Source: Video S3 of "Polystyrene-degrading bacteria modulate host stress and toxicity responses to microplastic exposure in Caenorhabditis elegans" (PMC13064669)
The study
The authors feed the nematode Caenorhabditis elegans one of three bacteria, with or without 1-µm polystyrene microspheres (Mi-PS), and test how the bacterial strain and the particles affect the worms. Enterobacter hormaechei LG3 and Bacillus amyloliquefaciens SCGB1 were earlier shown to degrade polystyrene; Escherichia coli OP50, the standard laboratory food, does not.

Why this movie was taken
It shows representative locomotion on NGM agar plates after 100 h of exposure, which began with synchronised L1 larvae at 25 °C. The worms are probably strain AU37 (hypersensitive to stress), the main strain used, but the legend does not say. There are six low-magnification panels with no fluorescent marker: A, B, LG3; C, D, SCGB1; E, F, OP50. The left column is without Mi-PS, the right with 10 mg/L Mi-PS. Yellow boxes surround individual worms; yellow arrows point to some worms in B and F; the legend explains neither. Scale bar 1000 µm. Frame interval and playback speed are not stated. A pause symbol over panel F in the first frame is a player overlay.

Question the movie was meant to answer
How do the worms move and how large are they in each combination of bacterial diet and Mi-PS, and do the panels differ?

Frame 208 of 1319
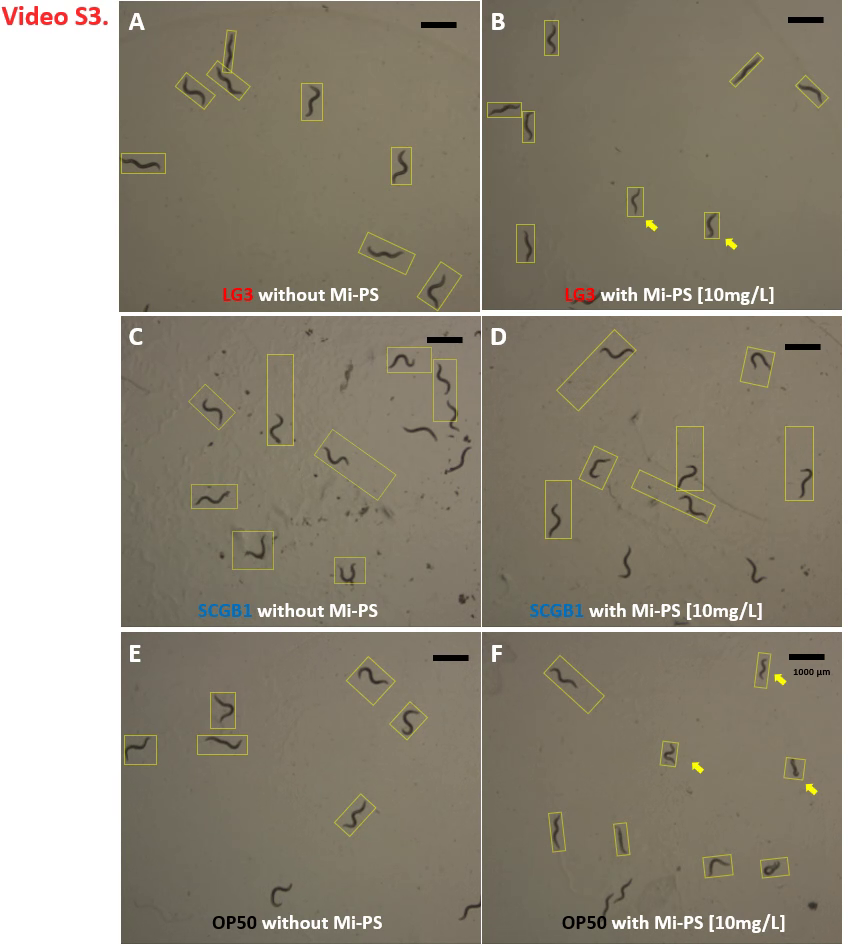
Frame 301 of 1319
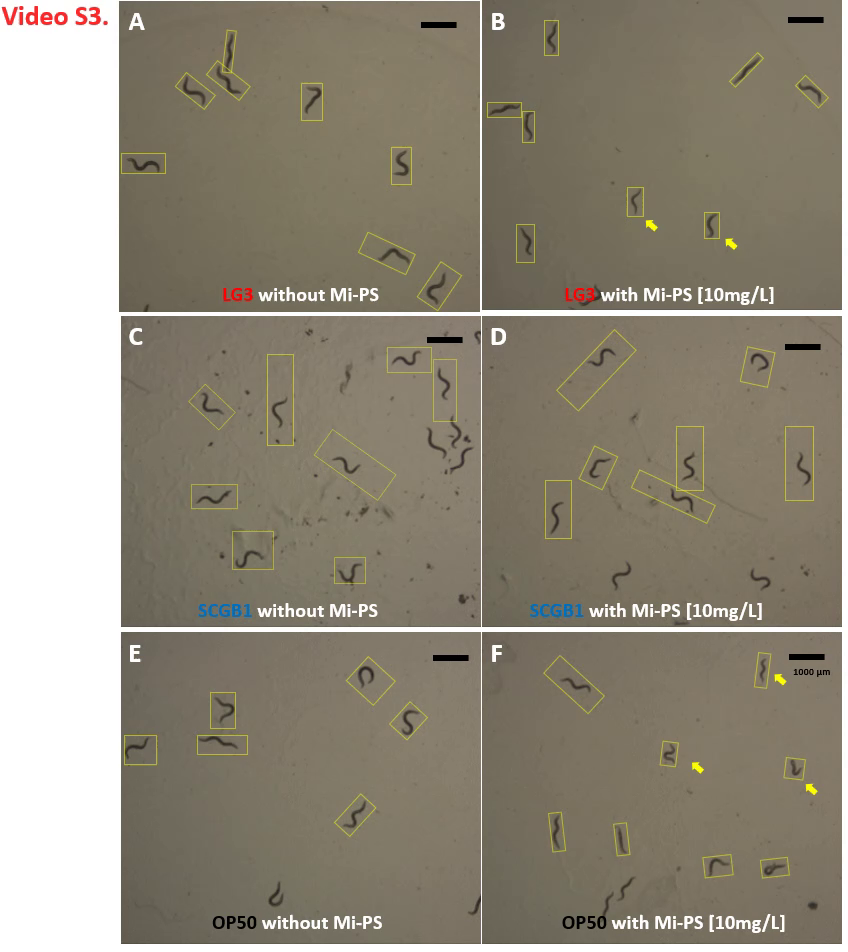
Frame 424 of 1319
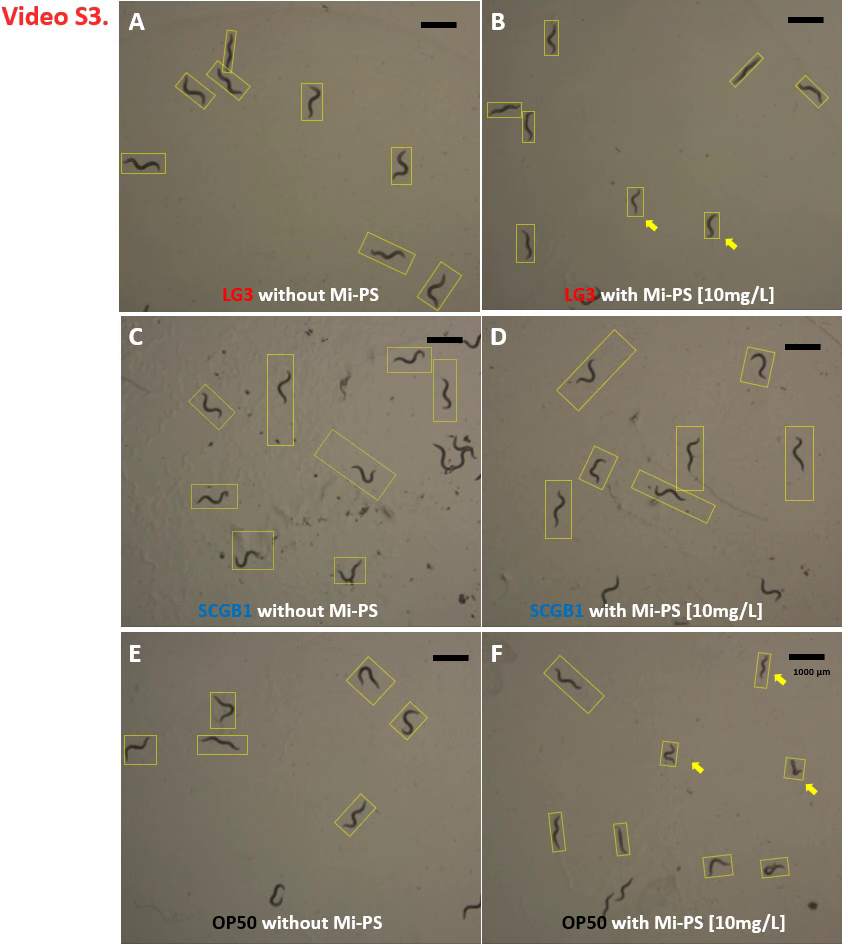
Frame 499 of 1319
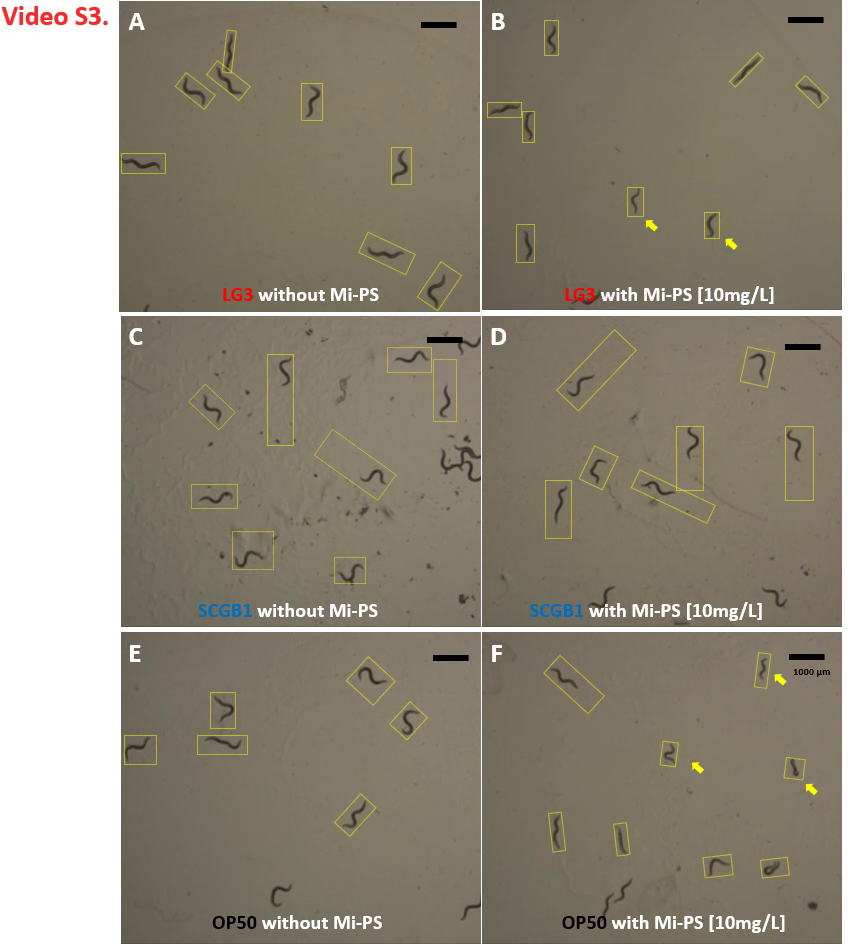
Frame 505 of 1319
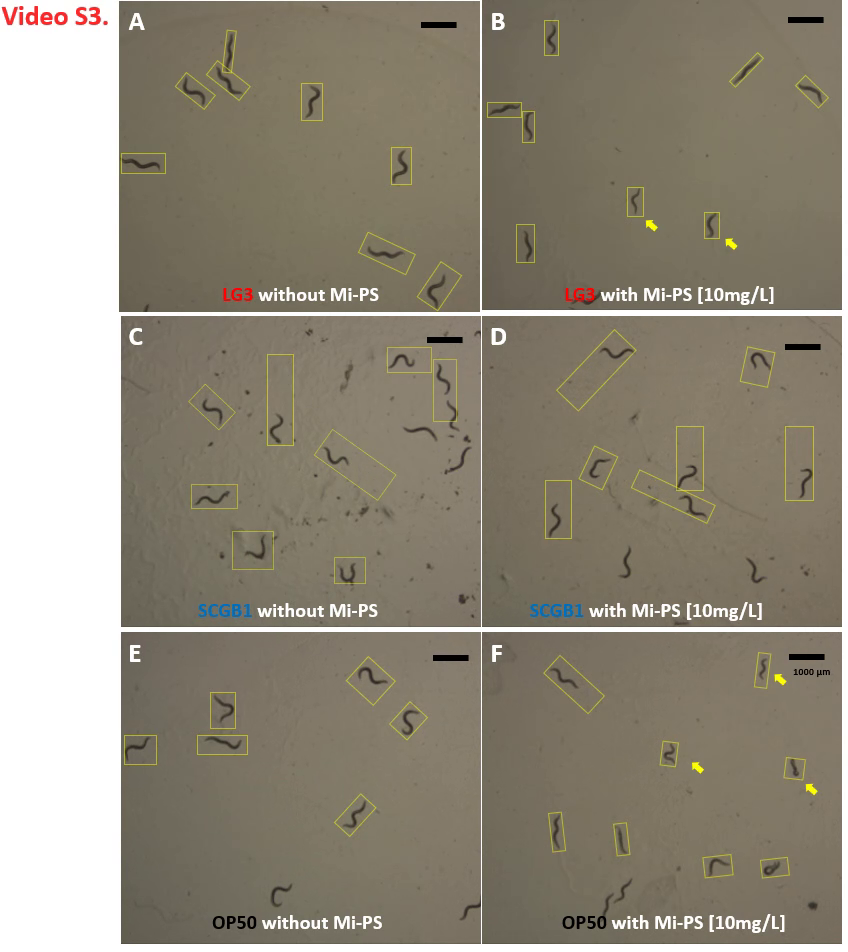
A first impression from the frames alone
SCGB1 raises travel even without Mi-PS, and body size does not explain it. Seen: in one replayed run, many SCGB1 worms travel about 0.9-1.7 mm with or without Mi-PS, including unboxed worms, whereas particle-free LG3 and OP50 worms of the same length mostly stay within a few tenths of a millimetre. Inference: movement and growth are separable outcomes here. High travel is a baseline property of the SCGB1 plate, so in this movie it should not be read simply as rescue from plastic. Established: worms roam more on poor food and dwell more on good food, so high travel could mean better fitness, poorer or less edible food, aversion, or being off the lawn.

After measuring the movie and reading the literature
Worms on Bacillus stay mobile, even without plastic
In one filmed plate per condition, some worms raised for about four days on the Bacillus strain SCGB1 still travelled while none of the plastic-free worms raised on the other two bacteria did; the paper's own graph shows the same gap and suggests the others slowed down rather than SCGB1 worms speeding up, for a reason that was not tested.

What could not be tested comes first: there is one recording per condition, no other movie shows locomotion, and nothing here tests why the diets differ.

What is seen: without plastic, 3 of 8 tracked SCGB1 worms travelled at least 0.5 mm, against 0 of 15 on LG3 and OP50 (Fisher p=0.032). With plastic, 6 of 9 SCGB1 worms did. One further unboxed, plastic-free SCGB1 worm moved about 0.7 mm before joining a clump. Counts hold at other thresholds and in the next replay; drift is nil; slow worms hold their posture; lengths are all about 1 mm. Against the first reader: only 2 of 8 plastic-free SCGB1 worms reach the stated 0.9-1.7 mm, 5 of 8 stay below 0.35 mm, and net travel against LG3 alone is not significant (p=0.10). The effect is strong in panel D and modest in C.

The inference that this is not simply rescue from plastic is supported, and the paper already plots it. In Fig. 6, untreated 100 h speeds are 31 (OP50), 44 (LG3) and 124 um/s (SCGB1), and plastic does not significantly change speed on OP50 or LG3 at that age. The text compares only within each diet.

Two corrections follow. 'SCGB1 raises travel' probably has the direction wrong: all untreated diets give about 110 um/s at 50 h, and the other two are lower at 100 h. And roaming on a poor lawn fits poorly with Methods, which film worms on plates without bacteria after 20 min. That is the stated protocol; the movie legend does not repeat it, and worms in C gather at dark clumps, so carried-over material remains possible.

The cause is open. Later decline on SCGB1 fits its longer lifespan. Later maturation could contribute: Fig. S7 shows SCGB1 worms laying eggs about 12-14 h later than OP50 worms and still in that window at 100 h. Against this, speeds are equal at 50 h despite different stages, the lag is short for a 3-4-fold gap, and that figure's legend and strain are unclear. Harm from live Gram-negative food, or hunger in SCGB1 worms, also remain.

Bacillus diets that preserve movement relative to OP50 are known, nearest PMC12546617. Fig. S20, cited beside this movie, shows neither SCGB1 nor untreated worms. The finding is real but modest in plastic-free worms, already plotted, and of a familiar kind.

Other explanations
Probabilities overlap where noted.
1. Harm from live Gram-negative food in sek-1 mutant adults (about 35%, a mechanism inside the best explanation). For: both slow diets are Gram-negative; with heat-killed food SCGB1's lifespan advantage is lost (4.7 vs 6.5-6.8 days). Against: heat-killed SCGB1 is worse than the others, so it is not a clean test; no locomotion data on dead food.
2. Hunger or off-food dispersal in SCGB1 worms because the food is poorer (about 20%, may coexist). For: shorter at 50 h (826 vs 910-921 um), narrower at 100 h (76.5 vs about 85 um). Against: equal length and similar or higher pumping at 100 h (98 vs 80-93 per min); equal speed at 50 h.
3. Plate or clip choice (about 10% for the movie's gap). For: one recording per condition, C plate visibly dirtier. Against: Fig. 6 pools nine recordings per group (Text S10).
4. Recording-rate mismatch (about 7%). For: frame interval unstated. Against: similar loop lengths of about 298-306 frames; still and travelling worms together in C, D and F; same order in WormLab speeds.
5. Lawn-quality roaming, aversion or leaving a lawn during filming (about 5%). For: dark clumps in C. Against: Text S10 says no lawn.
6. Body size: length matched; width differs by about 10% and was not tested as a cause.

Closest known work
Nearest: the source, PMC13064669 (opened): same experiment; Fig. 6 plots the gap.
Nearest outside it: PMC12546617 (opened passages): B. subtilis TO-A diet gives day-13 worms better thrashing and pumping than OP50. Same: Bacillus diet with preserved movement. Differs: wild type, 20 C, adult-onset feeding, old age, on-diet plates.
PMC12943744 (opened passages): B. subtilis WTC019 raises head thrashing vs OP50 with age; swimming, not crawling.
PMC4993345 (opened passages): B. subtilis-fed worms live longer and keep a muscle myosin reporter longer than E. coli-fed; brood not reduced, which argues against dietary restriction for that species.
PMC6316807 (opened passages): Clostridium butyricum raises motility class at each age.
PMC4519269 (opened passages): B. amyloliquefaciens JX1 is less preferred, fewer offspring, longer life; no locomotion found in those passages.
PMC10610199 (not opened, abstract): Lactococcus improves locomotion.
Left as new: only the untested remark that equal clock age may not be equal physiological age in this assay.

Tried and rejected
Drift: rejected (0 px). Writhing in place in A and E: rejected, low posture turnover (a first attempt failed on a code error). Threshold or window dependence: rejected, same counts. Frame 208 as common start: rejected. Lawn roaming as the main cause: disfavoured by Text S10, not excluded by the pixels. Fully tracking C's right-hand clump: failed, worms merge. Absolute speed from the movie: not possible, frame interval unstated. Locomotion in S1 and S2: not shown.

